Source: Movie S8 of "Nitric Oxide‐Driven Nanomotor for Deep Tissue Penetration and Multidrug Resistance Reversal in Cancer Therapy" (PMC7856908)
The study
The authors make particles of heparin/folic acid loaded with L-arginine and the anticancer drug doxorubicin (HFLA-DOX; about 50 nm by electron microscopy), which they call nanomotors. L-arginine is meant to be converted to nitric oxide by nitric oxide synthase and reactive oxygen species around cells. They test how the particles behave with cancer cells and with other cell types.

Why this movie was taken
It is part of the work on how macrophages handle the particles. HFLA-DOX is filmed in a culture of RAW264.7 macrophages (printed "RAW246.7" in the supplement). It is a single panel that looks like transmitted-light microscopy; the microscope is not stated for this movie. No fluorescent marker is described and the colours are not explained. The supplement gives 30 s; the file has 893 frames, about half of them distinct. There is no printed clock, label or scale bar, and the paper does not say which visible specks, if any, are particles.

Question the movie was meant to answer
What, if any, motion do HFLA-DOX particles show in the RAW264.7 cell environment over 30 s?

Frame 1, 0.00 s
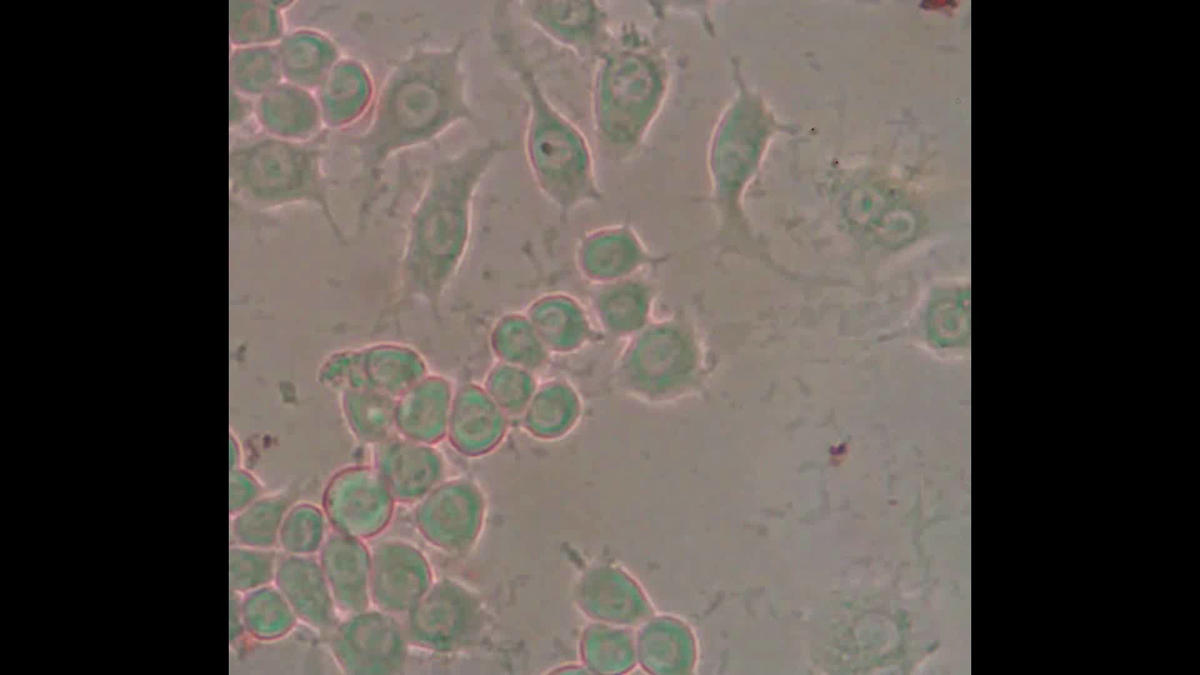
RAW264.7 cells are a mouse macrophage line, adherent phagocytes that sample their surroundings with ruffles and thin processes and take up particles by endocytosis and phagocytosis. In other work, resting cells make little inducible nitric oxide synthase, and inflammatory stimuli raise it strongly; the enzyme converts L-arginine to nitric oxide and citrulline. The experiment asks whether that enzyme, or reactive oxygen species near the cells, acts on the L-arginine in HFLA-DOX enough to move the particles, and how they move among cells that can also capture them.

The culture holds two shapes of cell. Compact, rounded cells pack into clusters with bright edges, as thicker, weakly spread cells do, while flatter cells have spread or become spindle-shaped and extend long tapering processes, a form often linked to adhesion or activation, though shape alone cannot show that here. Many cells have clear nuclei, and most look intact; one at a cluster's edge has a lumpy, blebbed margin, possibly from damage. A dark body lies beside the nucleus of one spindle cell, perhaps ingested material or something resting on top. Single 50 nm particles would not be resolved, so the dark specks and clumps between cells could be aggregates or debris, and one still frame says nothing about motion.

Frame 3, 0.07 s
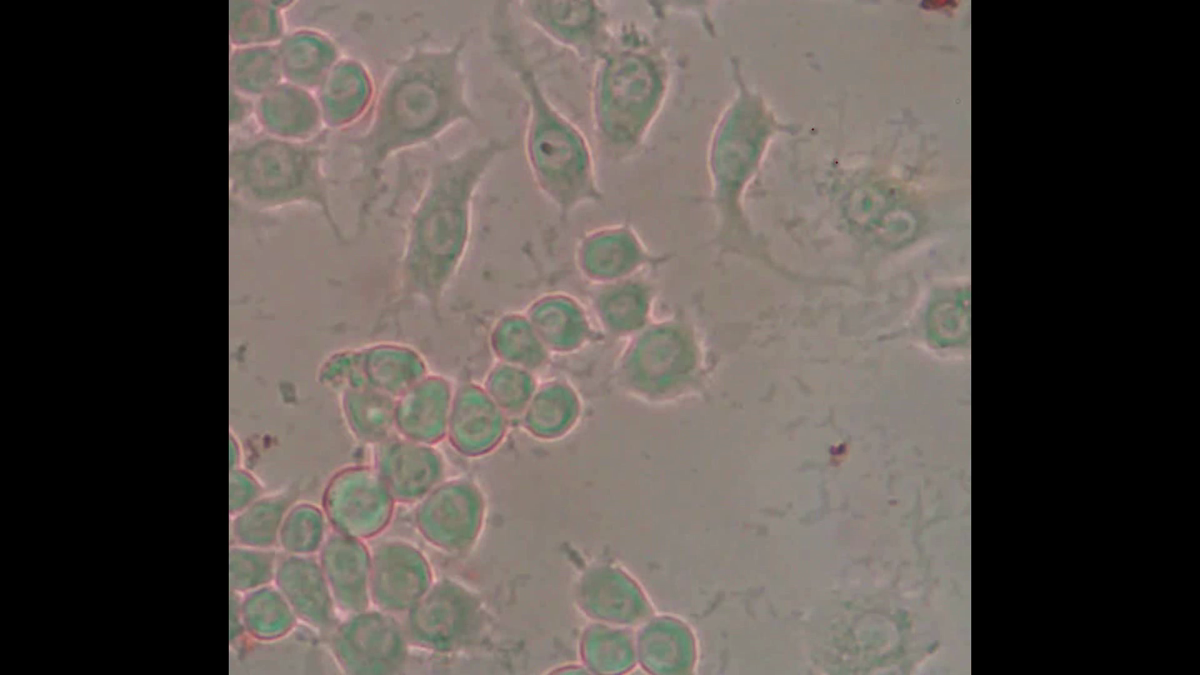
The macrophages do not visibly change over these 0.07 s. Rounded cells keep their contacts, spindle cells keep their processes, and the lumpy margin at the cluster's edge holds its form. That is expected, because actin-driven ruffling and spreading take seconds to minutes, and bleb growth usually takes seconds, so stillness here does not separate a living margin from a damaged one.

The dark clumps between cells and the body beside the spindle cell's nucleus also stay in place. A free 50 nm particle in watery medium would diffuse roughly one to two micrometres in this time, but it would not be resolved. A micrometre-sized aggregate would shift only a few tenths of a micrometre, easily missed here. The clumps may be stuck to the dish or cells, or simply too large to move detectably, so this interval neither shows nor excludes nitric oxide-driven motion.

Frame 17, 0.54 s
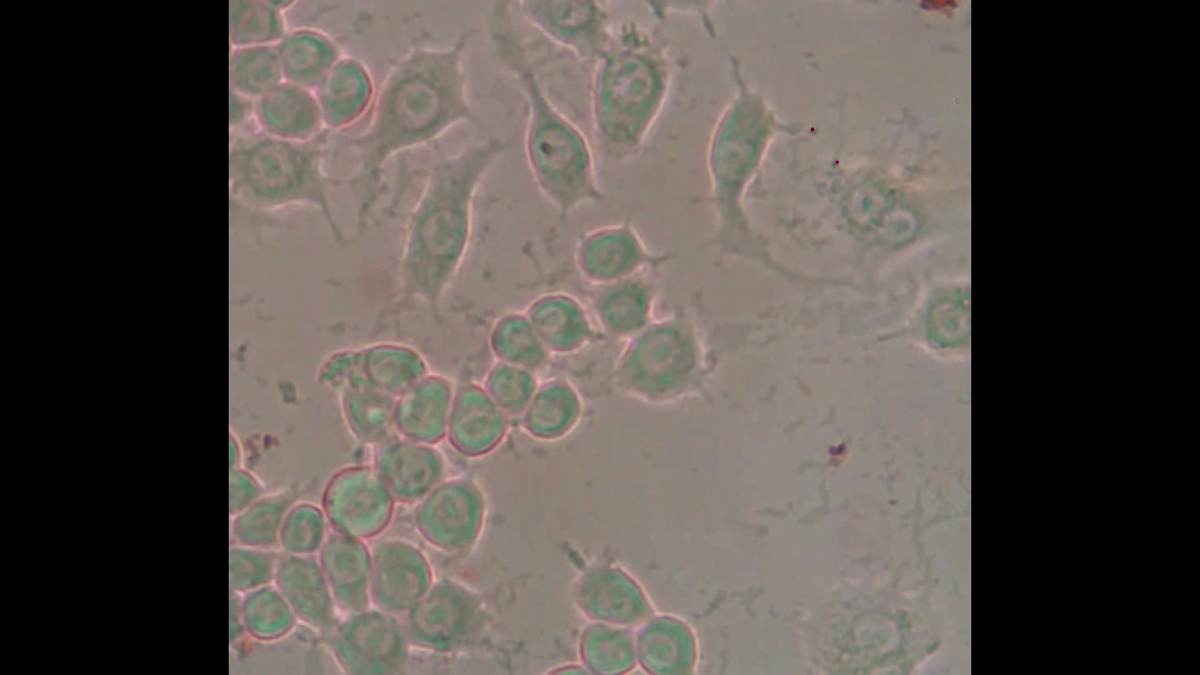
The macrophages still hold their shape after almost half a second: the spindle cells keep their processes, and the lumpy cell margin neither swells nor retracts, as expected if actin remodelling needs longer.

The interval says more about the material around them. Two small, compact specks lie between a spindle cell's side process and the neighbouring spread cell, and both stay almost exactly in place. A mark is now drawn at the edge of each one and keeps every position it has held, as a tracking overlay does, so these are very probably the objects the authors follow as HFLA-DOX; at about a micrometre they could only be aggregates, not single 50 nm particles. Judging scale from rounded cells, typically 10 to 15 µm across, the specks moved no more than a few tenths of a micrometre. A free micrometre-sized particle would typically diffuse about 1 µm in this time, so they are probably attached to the dish or to thin cell processes, although one short displacement is weak evidence. No directed, nitric oxide-driven movement is visible.

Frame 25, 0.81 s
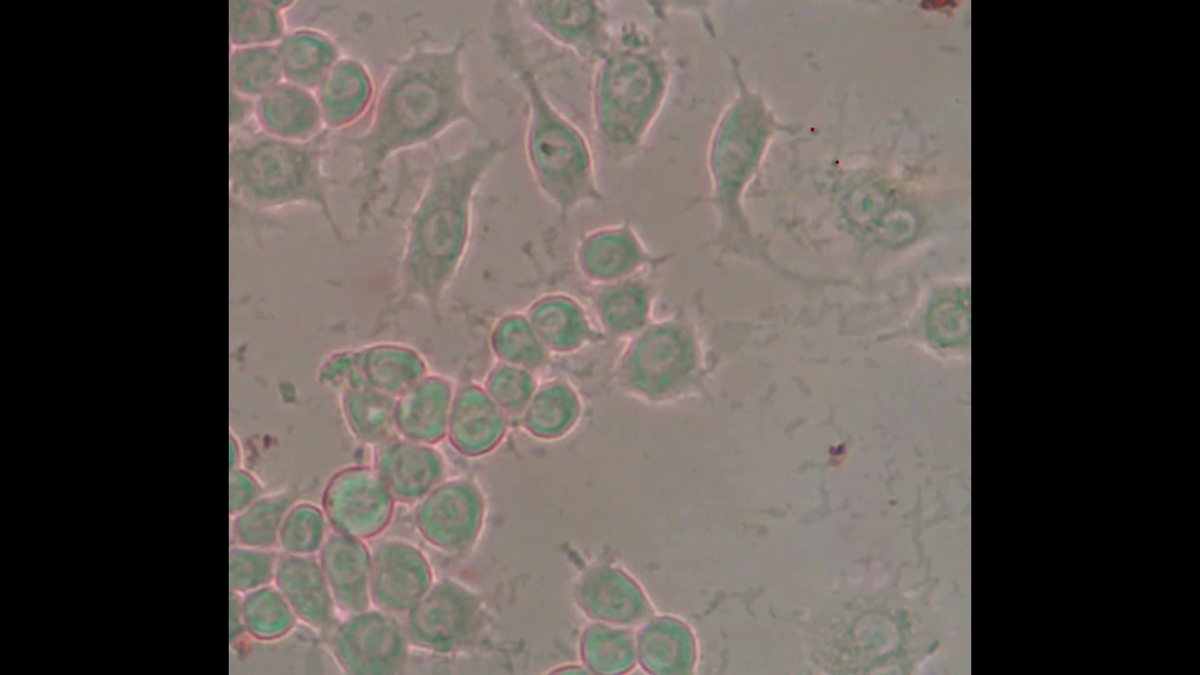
The macrophages show no visible response over this quarter-second: rounded cells keep their contacts, spindle cells keep their processes, and the lumpy margin holds its form.

The two specks between the spindle cell's side process and its spread neighbour remain in place, although a free micrometre-sized particle would typically diffuse roughly half a micrometre or more in this time. Their continued stillness strengthens the earlier guess that the dish or fine cell processes hold them.

The dark clump in the cell-free area also stays beside the same faint threads; its slight changes in outline are no larger than compression flicker. These threads do not visibly sway, so they are probably stuck to the dish, perhaps as residue left by cells or as deposited debris. Any nitric oxide made here is not visibly propelling the material that can be seen, but unresolved single particles could still be moving.

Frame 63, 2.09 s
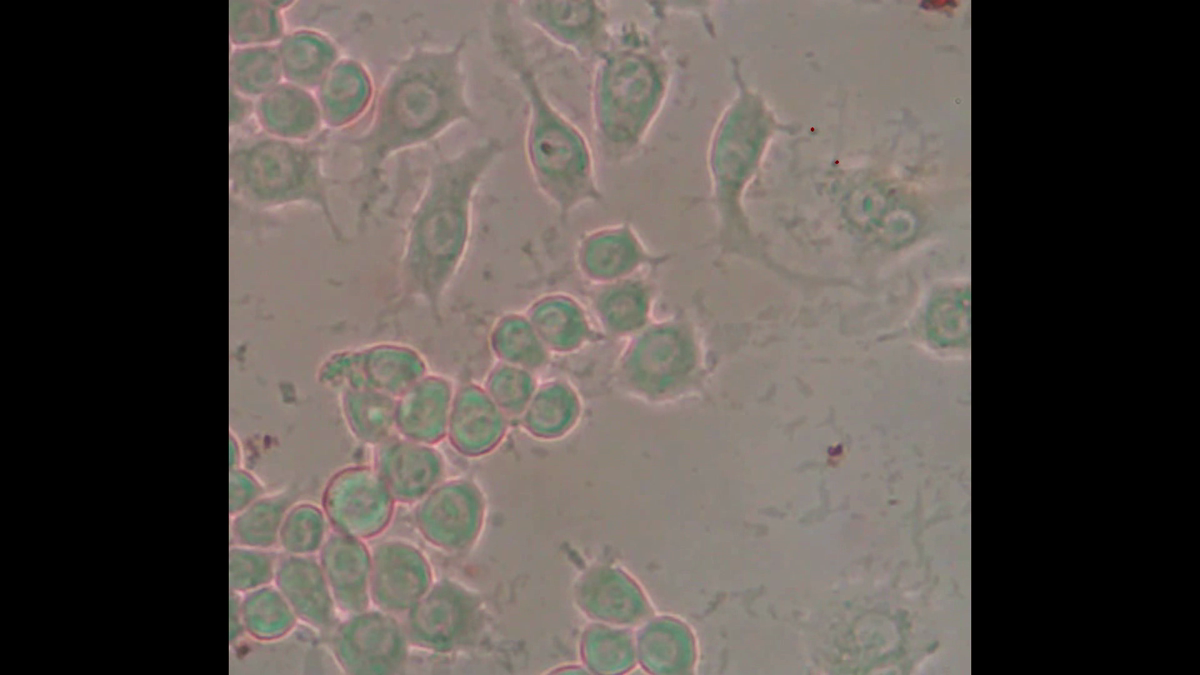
The macrophages remain essentially still, as expected if their cytoskeletal remodelling takes longer than 1.3 s, but the dark clump in the cell-free area now shifts slightly. Its dark part creeps toward the clustered cells by roughly 0.4 µm, judged from cell size, and its outline becomes more compact, while the faint threads beside it and a smaller speck nearby stay put. This makes movement of the dish or camera unlikely, and it weakens my earlier view that the clump is firmly stuck; it may be loosely tethered and rocking or turning.

A shift this small needs no propulsion, because a free body a few micrometres wide would diffuse at least that far. Slow local flow could also contribute. Whether the clump contains HFLA-DOX is unknown.

The two tracked specks beside the spindle cell remain in place, which supports attachment. Because held objects cannot follow the liquid, their stillness does not tell us whether the medium itself is moving.

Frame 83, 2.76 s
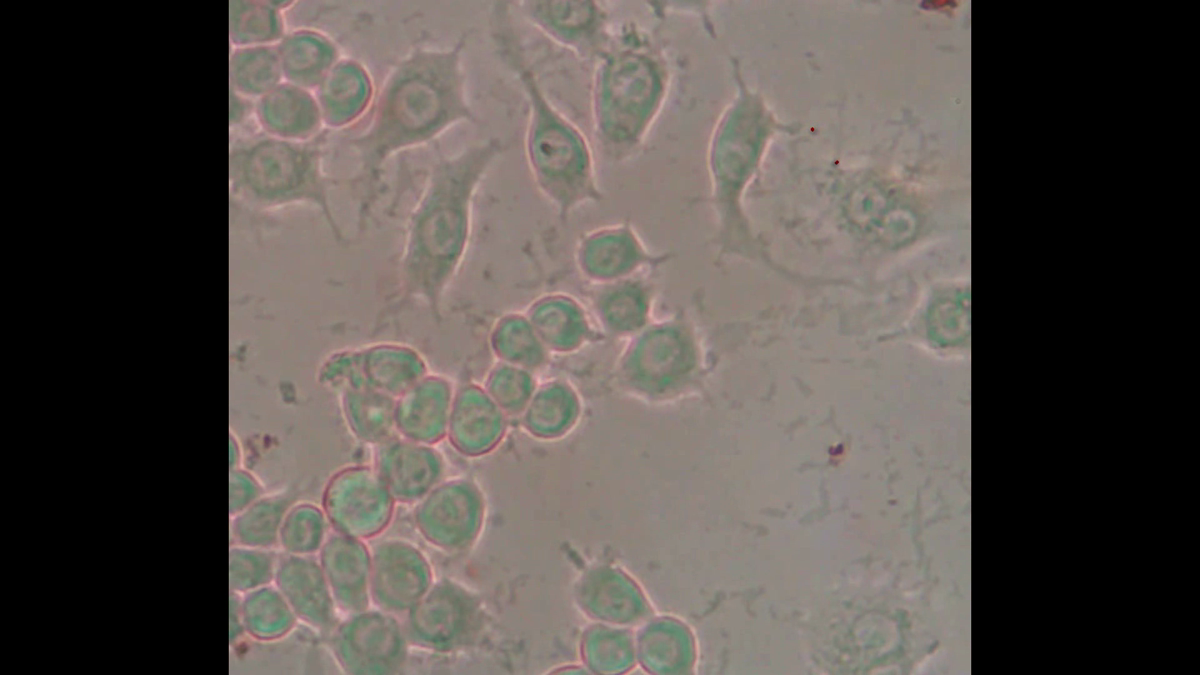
The clump in the cell-free area does not continue its creep toward the clustered cells. Its dark part stays within a few tenths of a micrometre, and any small shift is back away from them, barely larger than the flicker in its outline. Steady propulsion or flow should have carried it further the same way, so the earlier displacement now looks more like tethered rocking, or partly a compression effect, than travel. A freely diffusing body this size would also typically wander about as little in 0.7 s, so its attachment remains unsettled.

The two specks beside the spindle cell remain fixed as well, making attachment the simplest explanation for them. The macrophages hold their contacts and processes, and none visibly extends toward the clump or engulfs it. Nitric oxide could still be produced, and single particles could still move, without showing here.

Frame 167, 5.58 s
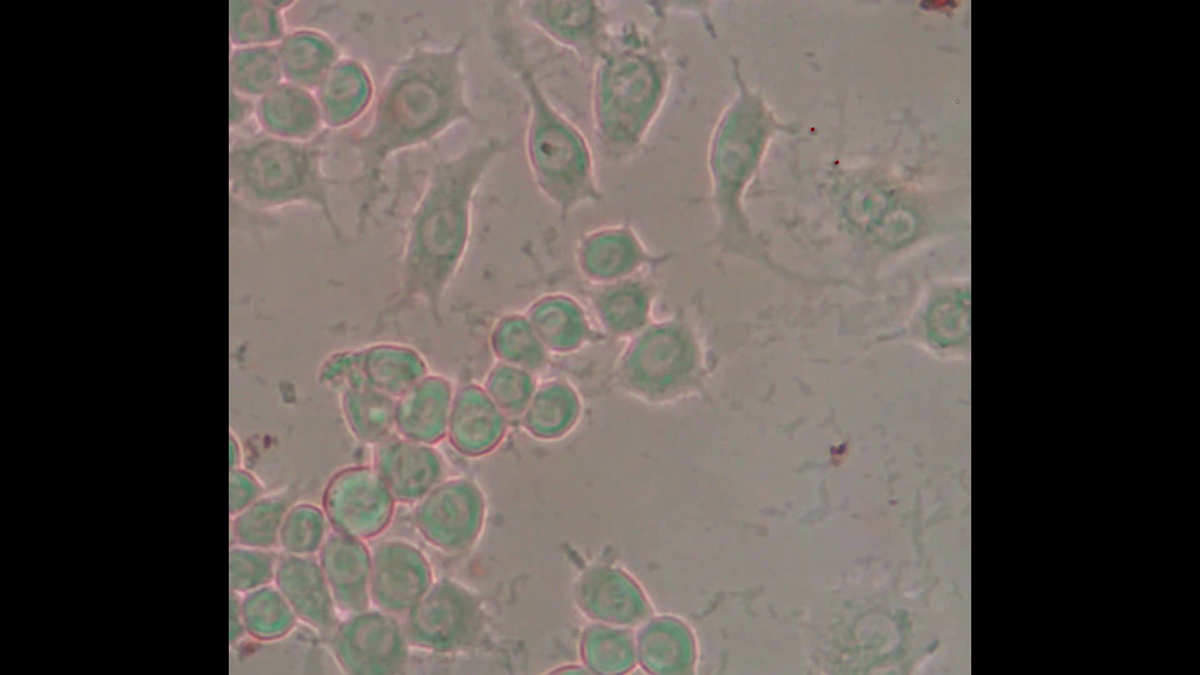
The medium over the macrophages appears to be moving slowly. Several blurred bodies, out of focus and therefore probably above the cell layer, shift by about 1 to 4 µm over these 2.8 s, and the clearest all go from the crowded side of the culture toward the emptier side. Independent Brownian motion or self-propulsion should not usually give one shared direction, so a weak current is the simplest explanation, though the steps are still small.

The clump in the cell-free area behaves as if held. Within the first half second its dark part shifts back, away from the clustered cells, by about 0.3 µm, then creeps only another 0.1 to 0.2 µm, when a free body this size would typically diffuse about 1 µm. That suggests rocking on a loose attachment.

The two tracked specks remain fixed, although free micrometre-sized particles would wander about 2 µm, so attachment is well supported. The macrophages hold their contacts, and the lumpy margin is unchanged, making rapid bleb growth unlikely. Motion of single particles remains untested.

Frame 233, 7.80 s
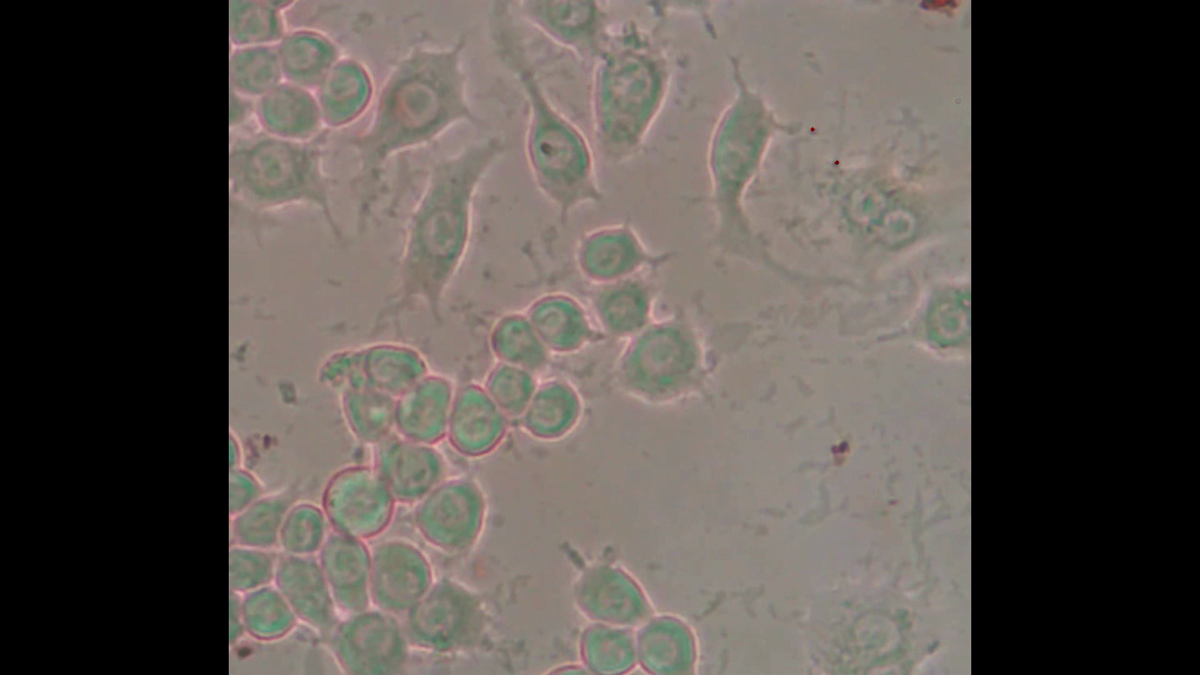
Unattached material keeps drifting past the macrophages toward the emptier side of the culture, while two cells change slowly. Over these 2.2 s the blurred bodies move by roughly 1 to 4 µm in that one direction, including a faint one passing over the nucleus of the many-cornered spread cell near the upper cluster. A current in the medium would carry them like this.

A cell of the small lower cluster tilts the thinner of its two projections by about 30 degrees, from nearly upright toward its own edge. The liquid may push it, or actin may reposition it. The spread cell beside the spindle cell carries two finger-like projections, and one shortens and begins to merge with the other, as a small ruffle might.

The clump in the cell-free area keeps its two lobes but lifts as a whole by about 0.4 to 0.5 µm, mostly after 6.7 s, as a loosely held aggregate would. A smaller speck nearby keeps its position but loses contrast, perhaps by moving in depth. The two tracked specks stay fixed, and no cell captures material.

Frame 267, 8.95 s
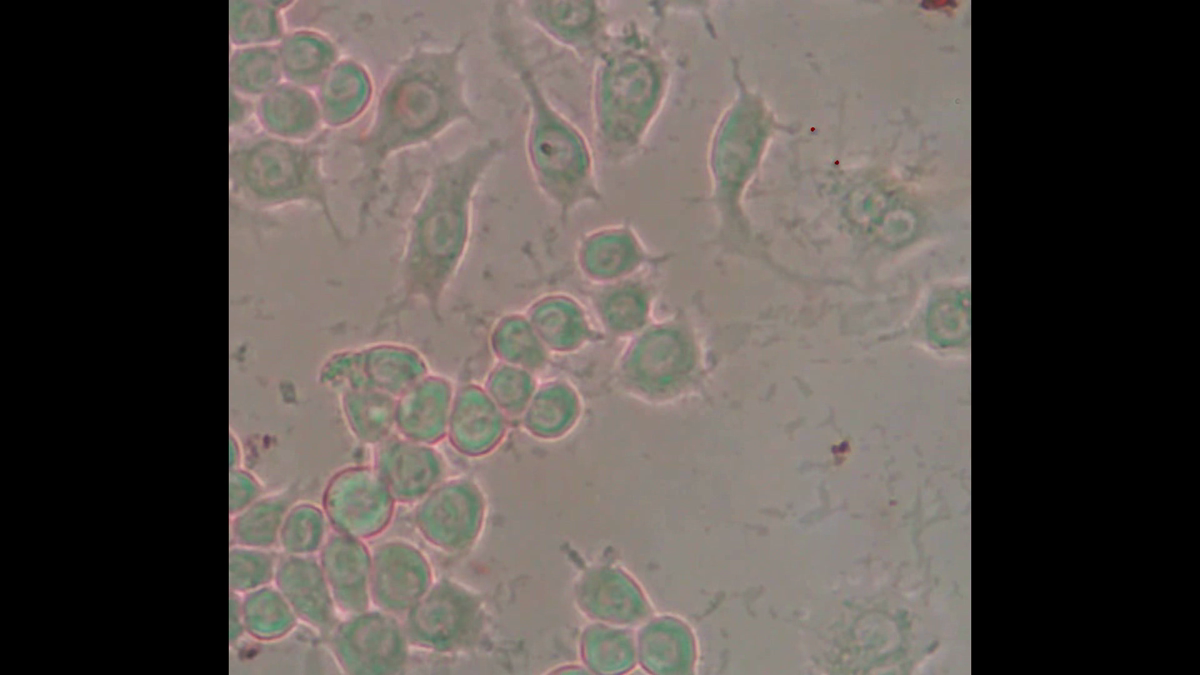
The liquid still carries loose material among the macrophages. In 1.15 s the blurred bodies shift by roughly 0.5 to 2 µm, again toward the emptier side of the culture. Each step is within Brownian range, but the direction repeats that of the previous intervals, which favours a steady weak current over wandering or nitric oxide propulsion.

The dark body against the large lower cluster moves only about half a micrometre along the cluster's margin. It lags behind the blurred bodies, perhaps because it touches the cells or sits low, where flow is slowest; that cell's edge does not visibly move.

The clump in the cell-free area keeps its two lobes and shifts by only about 0.1 µm, which supports a tether. The two tracked specks remain fixed, so stage drift is excluded.

The macrophages hold their contacts and lumpy margin, but on the spread cell beside the spindle cell the two fingers have largely become one. No cup forms around any drifting body, so this is proximity at most, not uptake.

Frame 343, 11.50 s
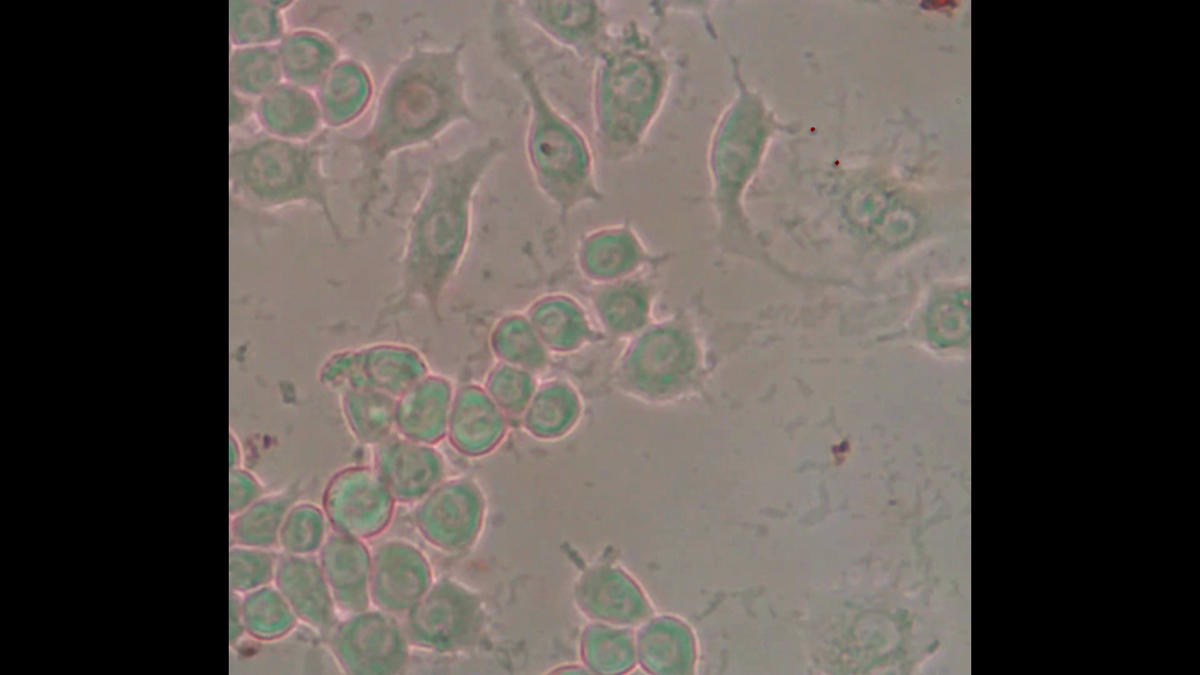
The current continues past the macrophages. Over these 2.5 s most blurred bodies move by about 2 to 4 µm toward the emptier side of the culture, farther than the roughly 2 µm a free micrometre-sized particle would typically diffuse and again in one direction. The body against the large lower cluster does not follow them and stays within about 1 µm, so contact with the cells probably holds it back.

Most macrophages show no clear change: the spread cell beside the central cluster keeps its fringed edge, and the rounded cells keep their contacts. One cell stays active, because the spread cell beside the spindle cell keeps remodelling its merged fingers into a blunter spike.

The dark body beside the spindle cell's nucleus stays in place. In other work, motor-driven phagosomes travel along microtubules at about 2 µm/s (PMC4752818), so if it is ingested material it is not being carried now; it could equally rest on top.

The two-lobed clump stays put, strengthening the case for a tether. Single particles remain untested.

